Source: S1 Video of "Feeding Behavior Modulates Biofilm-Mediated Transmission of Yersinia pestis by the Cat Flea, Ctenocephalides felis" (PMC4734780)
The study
The authors infect cat fleas (Ctenocephalides felis) with Yersinia pestis, vary how often they feed afterwards, and follow infection and transmission. They also compare the foregut anatomy of cat fleas and rat fleas (Xenopsylla cheopis).

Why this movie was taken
It is part of the foregut comparison. Digestive tracts of female fleas fed on sterile blood, chilled on ice and dissected in PBS; no cover slip. Left, A: C. felis; right, B: X. cheopis. Colour transmitted-light view; no fluorescent marker is described, and the red-brown content is ingested blood. The paper names the esophagus, the proventriculus (a foregut valve), the stomodeal valve (joined to the proventriculus base and extending into the midgut) and the midgut. They are not labelled here; from the layout, the large body is the midgut and the smaller round body the proventriculus. Real time, 15 s, within 2 min of dissection; many file frames are duplicates. No scale bar.

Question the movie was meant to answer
What movements, if any, do the parts of the dissected digestive tract make, where, in what direction and how often, and how do the two species compare?

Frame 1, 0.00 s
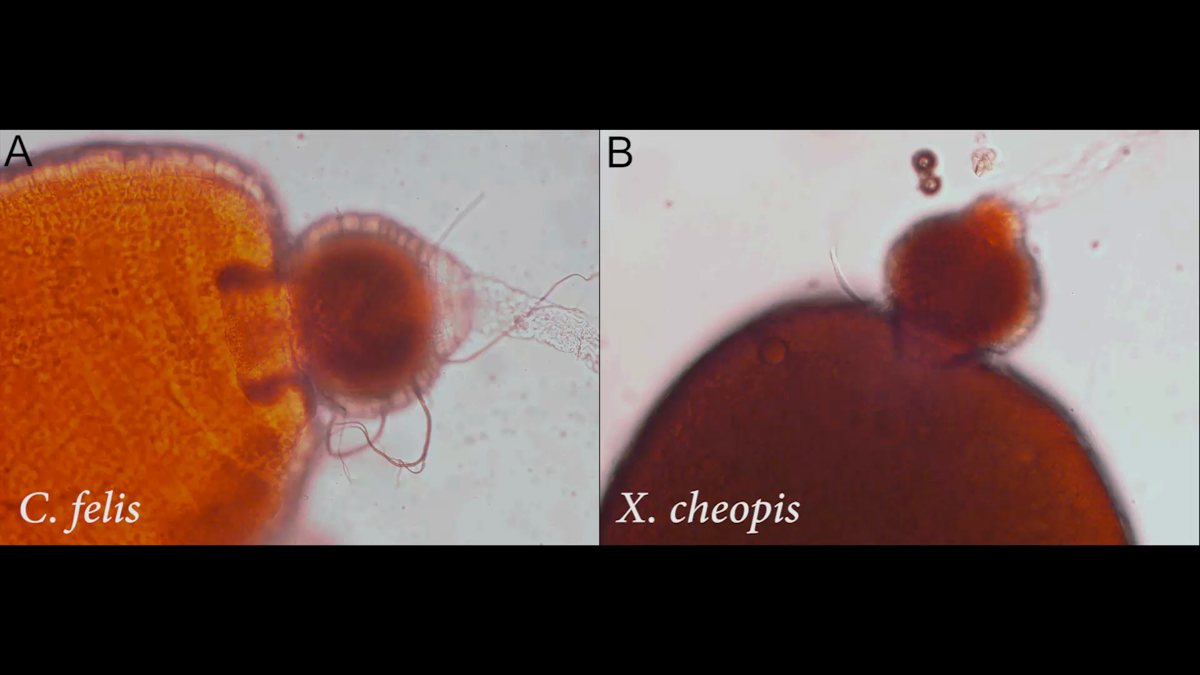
These are two isolated flea foreguts, each a muscular valve between the feeding tube and a blood-filled midgut. In a living flea, blood drawn up by the head pumps passes down the esophagus and through the proventriculus, whose cuticle-lined interior carries inward-pointing spines and is wrapped in muscle. From other work, its rhythmic contractions churn the blood and its spines help keep the meal from flowing back [PMC5794196]. *Y. pestis* can build biofilm on those spines and impair or block the valve. These guts hold only sterile blood, so the movie probes normal mechanics: whether the muscle still works outside the body, and how the two species differ.

At this instant, blood fills both the proventriculus and the distended midgut in each flea, so both valves hold blood on which contractions could act. In *C. felis*, pale, regularly spaced blocks around the proventriculus are probably muscle bands seen edge-on. The thick pale cap at its esophageal end fits the heavy muscle layer described there in cat fleas [PMC12654628], and two dark projections into the midgut probably mark the walls of the stomodeal valve. In *X. cheopis*, a dense midgut obscures that junction, but two dark bars dipping from the base of the proventriculus may be its valve walls. Brighter, probably thinner blood bulges toward the esophagus. That bulge could be a contraction phase or resting shape; one frame cannot tell, nor show whether either valve is open.

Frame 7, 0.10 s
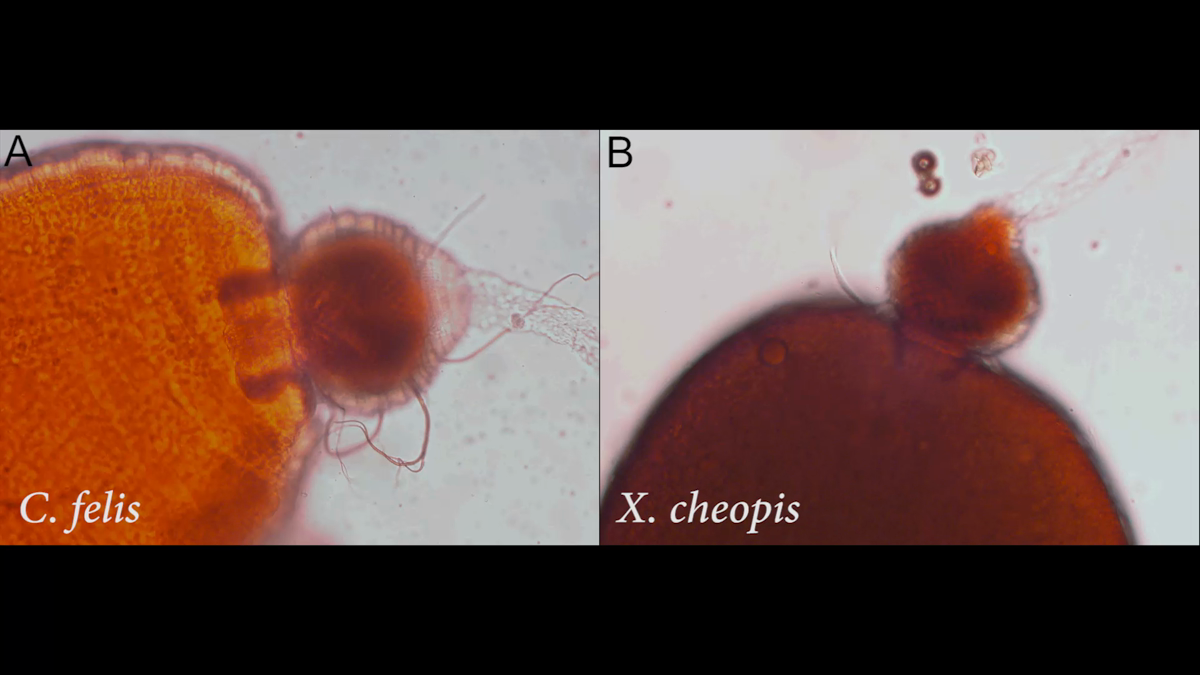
The *X. cheopis* proventriculus is contracting, so its muscle still works outside the flea. Within about 0.1 s its blood-filled body becomes smaller and its esophageal end draws toward the midgut, while the pale wall on the side away from the midgut's bulk thickens, as expected of shortening muscle. The blood inside turns from nearly uniform to patchy, with darker areas near the base, so the squeeze is probably redistributing it. Under the base, one of the two dark bars tilts more steeply into the midgut, as a stomodeal valve wall might if the squeeze moves it. The thinner blood by the esophagus remains, so the chamber has not emptied, and no surge into either neighbour is visible.

In *C. felis*, the stomodeal valve moves first. Its upper wall thickens and swings toward the opposite wall, narrowing the gap between them, while the esophageal face of the proventriculus has only begun to move inward. The midgut shoulder beside the valve is drawn in slightly with it. A valve wall that swings before the chamber has shortened is probably contracting itself rather than being pulled. One step cannot yet show rhythm or net flow direction.

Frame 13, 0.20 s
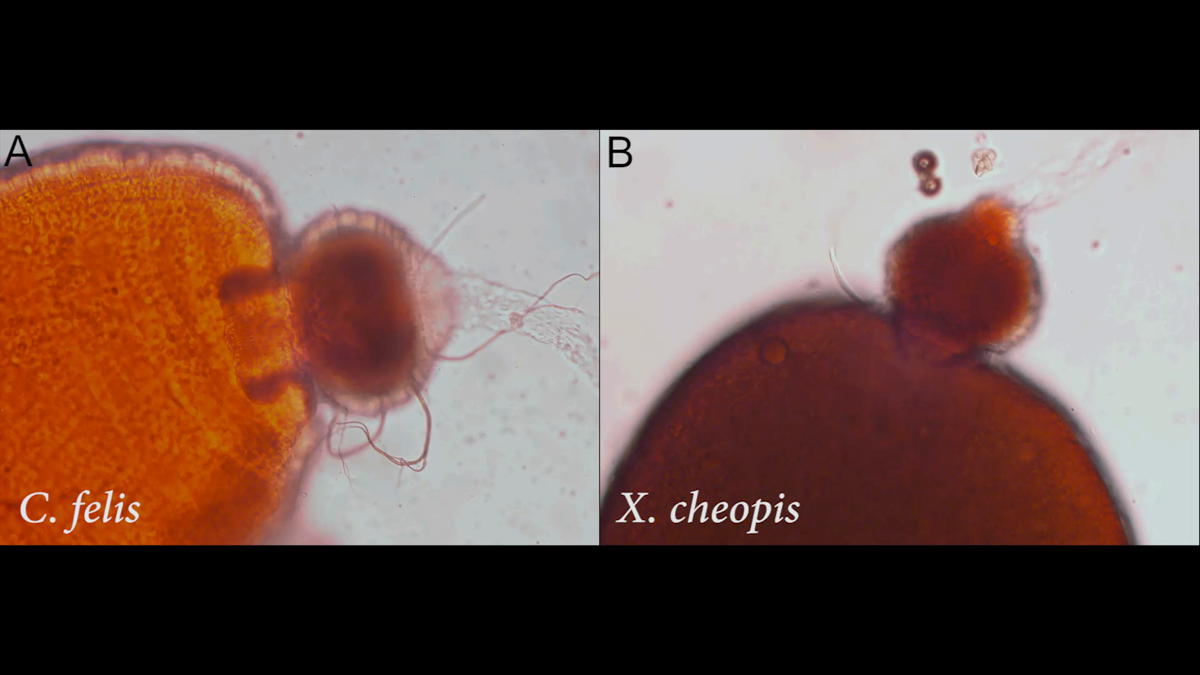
The *C. felis* proventriculus is now shortening strongly along the gut axis, while the *X. cheopis* one relaxes. In *C. felis*, the esophageal face draws toward the midgut and the blood inside changes from nearly round to a shorter mass with a flattened outer face. Blood near the midgut junction looks paler, so the wall is probably reshaping and shifting the contents as well as squeezing them. The stomodeal valve is ahead of the chamber: its upper wall reaches its greatest inward tilt at about 0.17 s and is already swinging back as the chamber flattens. A gap narrowed at the start of the squeeze could limit leakage into the midgut, but no moving blood shows whether it seals. The midgut shoulder dips and recovers with the valve wall.

In *X. cheopis*, the chamber becomes fuller and rounder, its esophageal end moves outward again and its blood looks more uniform. The quick return supports a contraction followed by relaxation, with retained blood spreading back through the chamber. The opposite phases reflect two independent guts, not a species difference.

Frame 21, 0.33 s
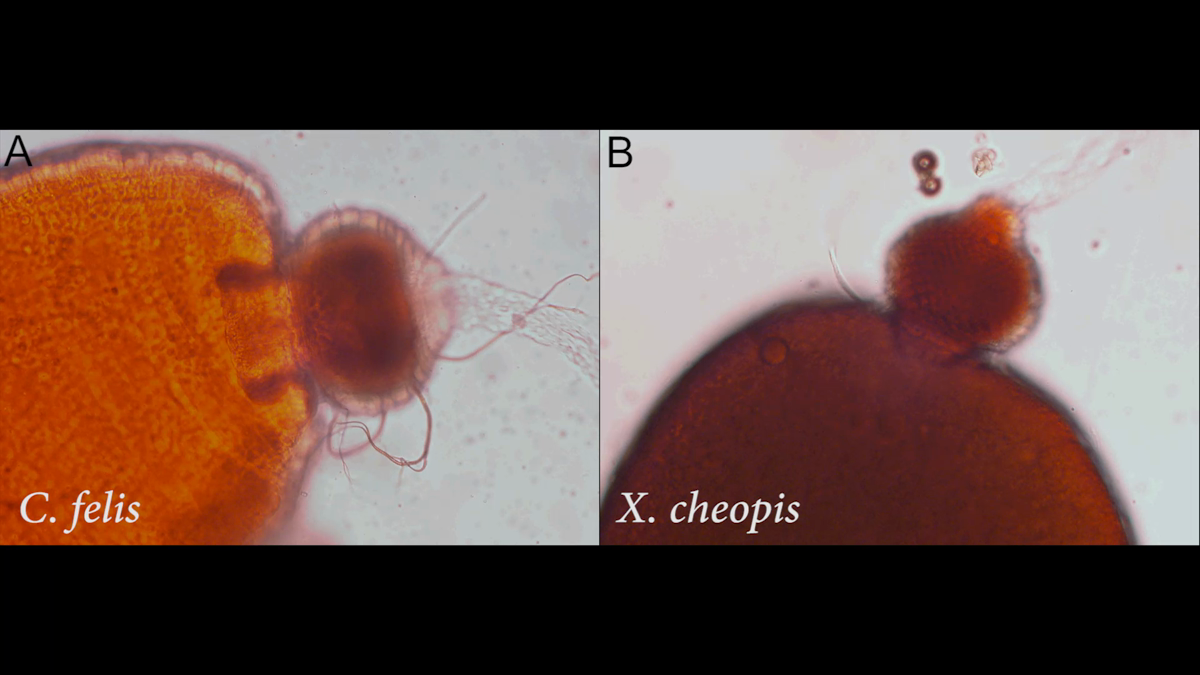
The *C. felis* proventriculus is holding its shortened state rather than relaxing at once, while its stomodeal valve has already let go. The blood inside keeps its flattened outer face, and the esophageal end stays drawn in for about another 0.1 s, so the chamber muscle probably remains active after the quick inward pull. Over the same time the upper valve wall swings back to its straight resting position and becomes narrower, reopening the gap. The wall straightens under a chamber that is still short, so the two are probably moved by separately timed muscle. Blood next to the midgut stays paler and a fine mesh shows there, perhaps the spines or inner lining where the blood layer has thinned, though focus could contribute. No stream of blood enters the midgut or esophagus, so this could be squeezing in place rather than pumping.

The *X. cheopis* chamber keeps almost the same outline, with only slightly patchier contents, so it is near rest between contractions. The midgut shoulder of *C. felis* is back at rest, and neither midgut shows a contraction of its own.

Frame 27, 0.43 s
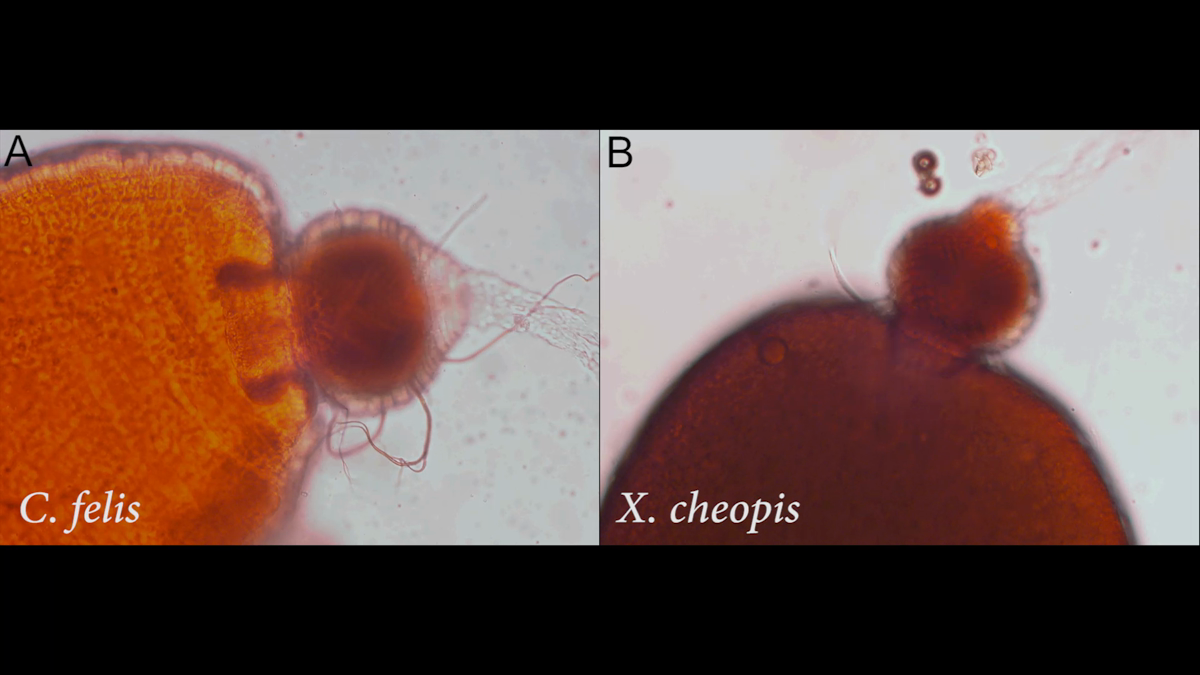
The *C. felis* proventriculus is now relaxing. The flattened esophageal face of its blood swings back outward, quickly at first and then more slowly, until the contents are nearly round again. The same dark blood spreads back through the chamber and no stream appears in the esophagus or midgut, which favours refilling by shape recovery, probably elastic recoil of the wall and cuticle as the muscle lets go. Faint oblique streaks now cross the blood and may be the inward-pointing spines. The mesh near the midgut persists as the chamber rounds up, so it is probably lining structure rather than a product of the squeeze alone. The stomodeal projections, already back at rest, hardly move.

The *X. cheopis* proventriculus is contracting again: its body narrows, its blood turns patchy, and the thinner blood near the esophagus stands out as a separate knob. Beginning 0.35 to 0.4 s after the first squeeze began, this hints at between two and three contractions per second, though two events cannot establish a rhythm. Neither midgut contracts.

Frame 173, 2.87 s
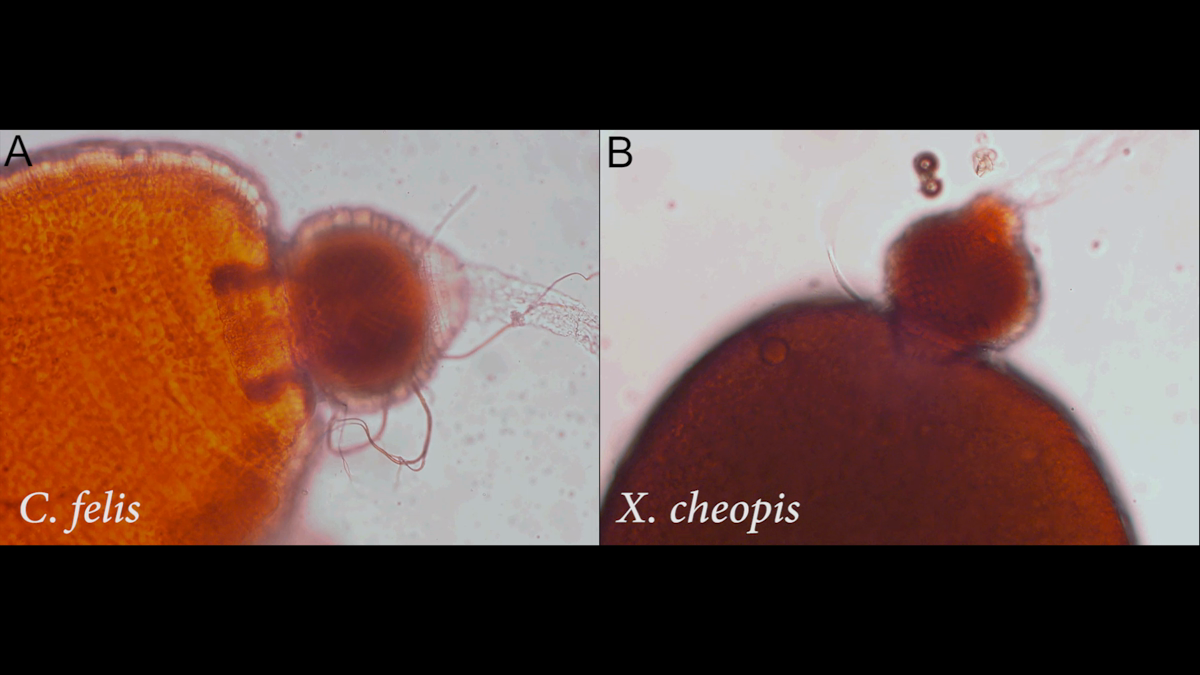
The *C. felis* midgut has contracted beside the foregut, on top of a repeating foregut beat. From about 2.0 s the shoulder next to the stomodeal valve is drawn in, most strongly at about 2.5 to 2.7 s, and its lining bunches into a thicker, folded band. The valve root and proventriculus shift toward the midgut with it, so the wall itself is probably shortening, and by 2.87 s it is partly relaxed. This lasts far longer than one foregut beat, so it probably comes from midgut muscle working on its own schedule. It could be part of peristalsis, which intact fleas show after feeding [PMC5794196], but one contraction cannot show that it travels.

Meanwhile the *C. felis* foregut repeats one sequence about every 0.5 s, or two beats per second. The upper stomodeal valve wall thickens and tilts inward while the chamber is still nearly round, the lower wall moves slightly toward it, and only then does the esophageal face flatten. Walls approaching from both sides suit active constriction, which could limit leakage while the chamber squeezes. The gap reopens before the chamber rounds up.

*X. cheopis* beats slightly faster, about every 0.43 s, with stronger and weaker squeezes alternating. The dark bars under its base, probably its valve walls, tilt in step with each squeeze. Both proventriculi stay full, so the beating looks more like churning than net pumping.

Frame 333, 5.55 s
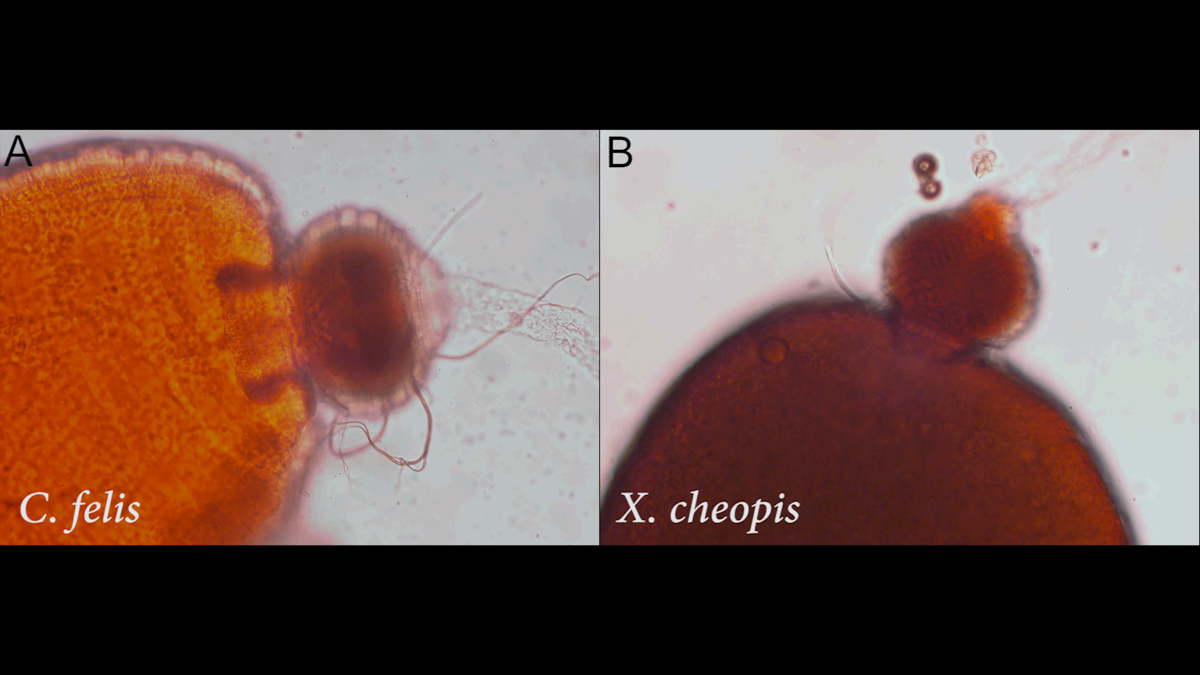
Both proventriculi keep beating several seconds on, and both still hold their blood. Because the guts are out of the body, the rhythm is probably generated locally, by the muscle itself or by neurons left on the foregut.

The *C. felis* midgut shoulder has relaxed, regaining most of its outline by about 4 s. The wall farther from the valve drew in slightly between about 3.6 and 4.2 s and then sprang back. That order suggests a contraction passing away from the foregut, but it was not seen crossing the wall in between, so a second local contraction fits as well.

The *X. cheopis* beat has a clear shape. From a full, round state the chamber contracts within about 0.05 to 0.1 s, its outline drawing in and its blood darkening in patches toward the base. It stays tight briefly, then rounds up and rests at least another 0.1 s, when rows of fine marks, probably spines, reappear across the blood. Beats come every 0.43 s, alternating stronger and weaker.

In *C. felis*, the upper stomodeal valve wall again tilts before the chamber flattens fully, at intervals of about 0.5 s, so it beats slightly more slowly than *X. cheopis*. Each tilt draws the midgut shoulder in a little. No net blood transfer is visible.

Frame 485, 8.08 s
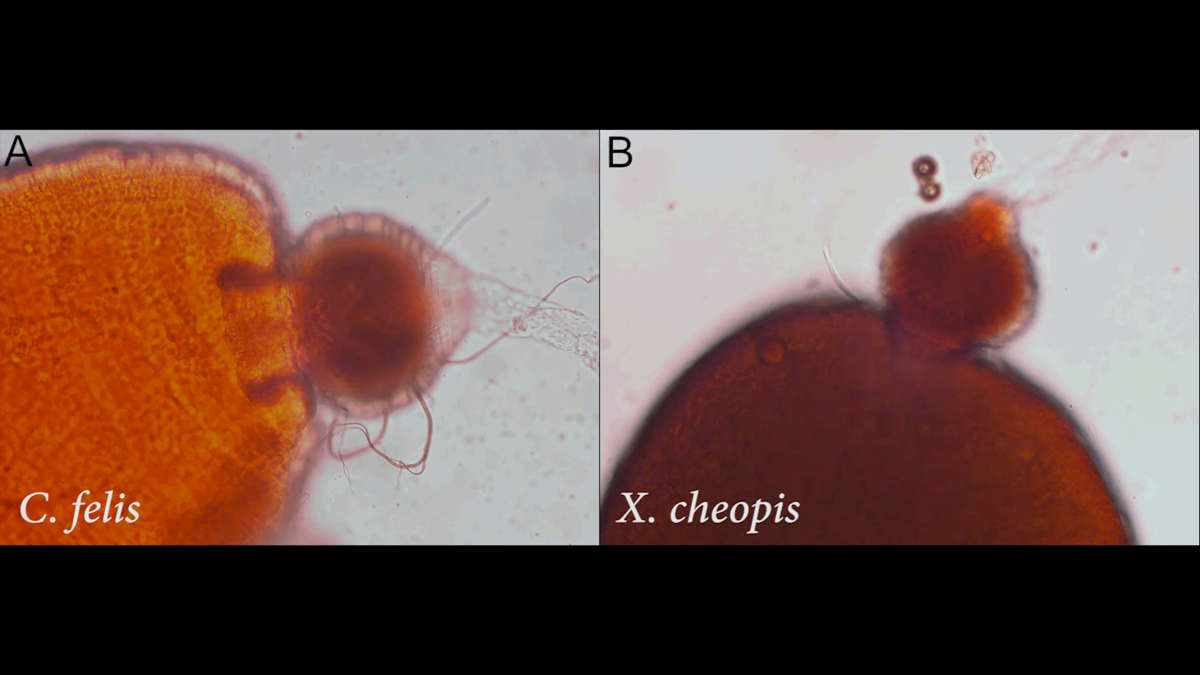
Both proventriculi are still beating, and neither has visibly lost blood, so the rhythm keeps churning a retained meal. At about 7.9 s the two guts contract almost together, whereas at the start they were out of phase. *X. cheopis* beats every 0.43 s and *C. felis* about every 0.5 s, so two independent local rhythms are drifting past each other.

The *X. cheopis* muscle tightens in about 0.1 s and relaxes over a slightly longer time. At peak squeeze the outer wall thickens and an oblique dark band crosses the blood, while the rows of probable spines are displaced. The wall is probably folding the lining and crowding the spines through the blood, which could break up clots or cell clumps. Under the base, the dark bar on the side away from the midgut's bulk tilts steeply into the midgut and swings back as the chamber rounds out. Pale streaks between the bars become clearer at the same time. The bars are probably stomodeal valve walls moved by the squeeze, although the base may only be tugging on them.

In *C. felis*, the valve wall reaches its full tilt near 7.8 s and the chamber its flattest shape near 7.9 s, so the valve-first order holds. The midgut shoulder twitches inward with the valve but does not contract strongly again, and the esophagus of *C. felis* remains free of visible blood.

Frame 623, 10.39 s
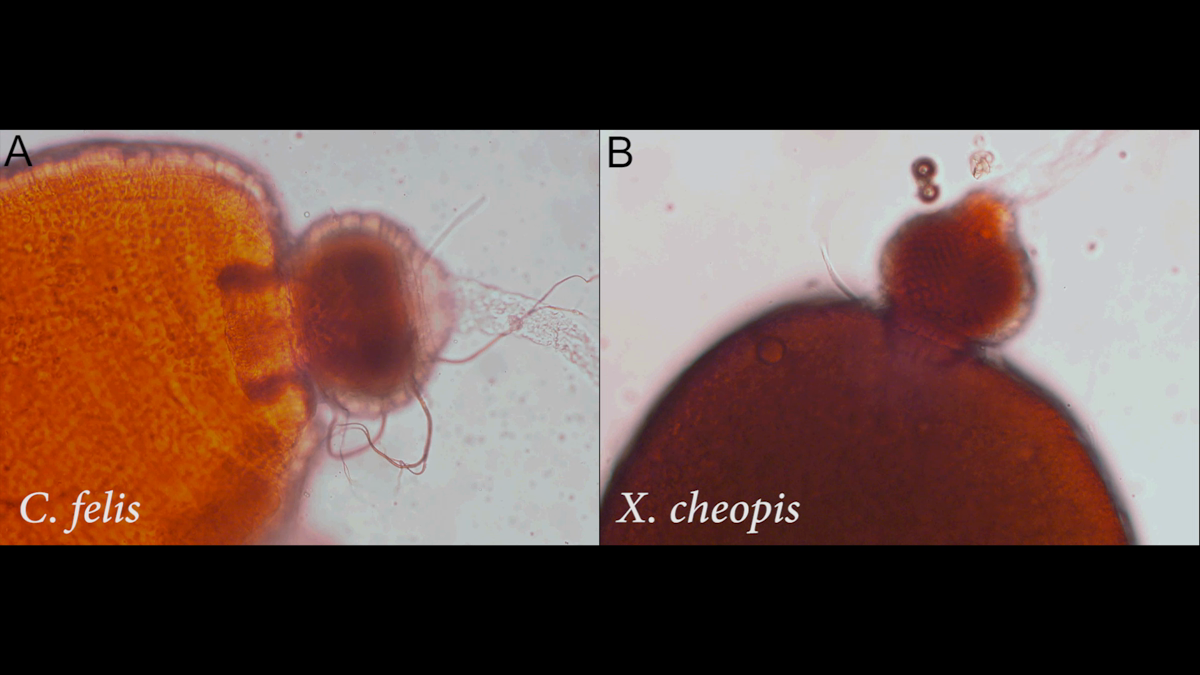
Both foreguts keep their rhythm and their blood after more than 10 s, so local beating is sustained without visible emptying. In *C. felis*, the upper stomodeal valve wall again thickens and tilts about 0.05 to 0.1 s before the esophageal face of the proventriculus flattens fully, and it is straightening again while the chamber is still short. The chamber reaches the same flattened state about every 0.5 s, so the rate is holding near two beats per second.

The *X. cheopis* beat is lopsided: its chamber tightens within about 0.05 to 0.1 s, rounds out over roughly 0.15 s, then rests with the probable spine rows visible again. This fits fast active shortening followed by slower, probably elastic, recovery. Beats come every 0.43 s, about 2.3 per second, and every second one is weaker along the flank facing the midgut's bulk.

The streaks at its base persist faintly at rest, so they alone do not report valve tension; the dark bars beside them, which tilt and return with each squeeze, are the better sign of movement there. *X. cheopis* now tightens as *C. felis* relaxes, consistent with independent rhythms. The *C. felis* midgut shoulder dips slightly with each valve tilt, but neither midgut contracts strongly.

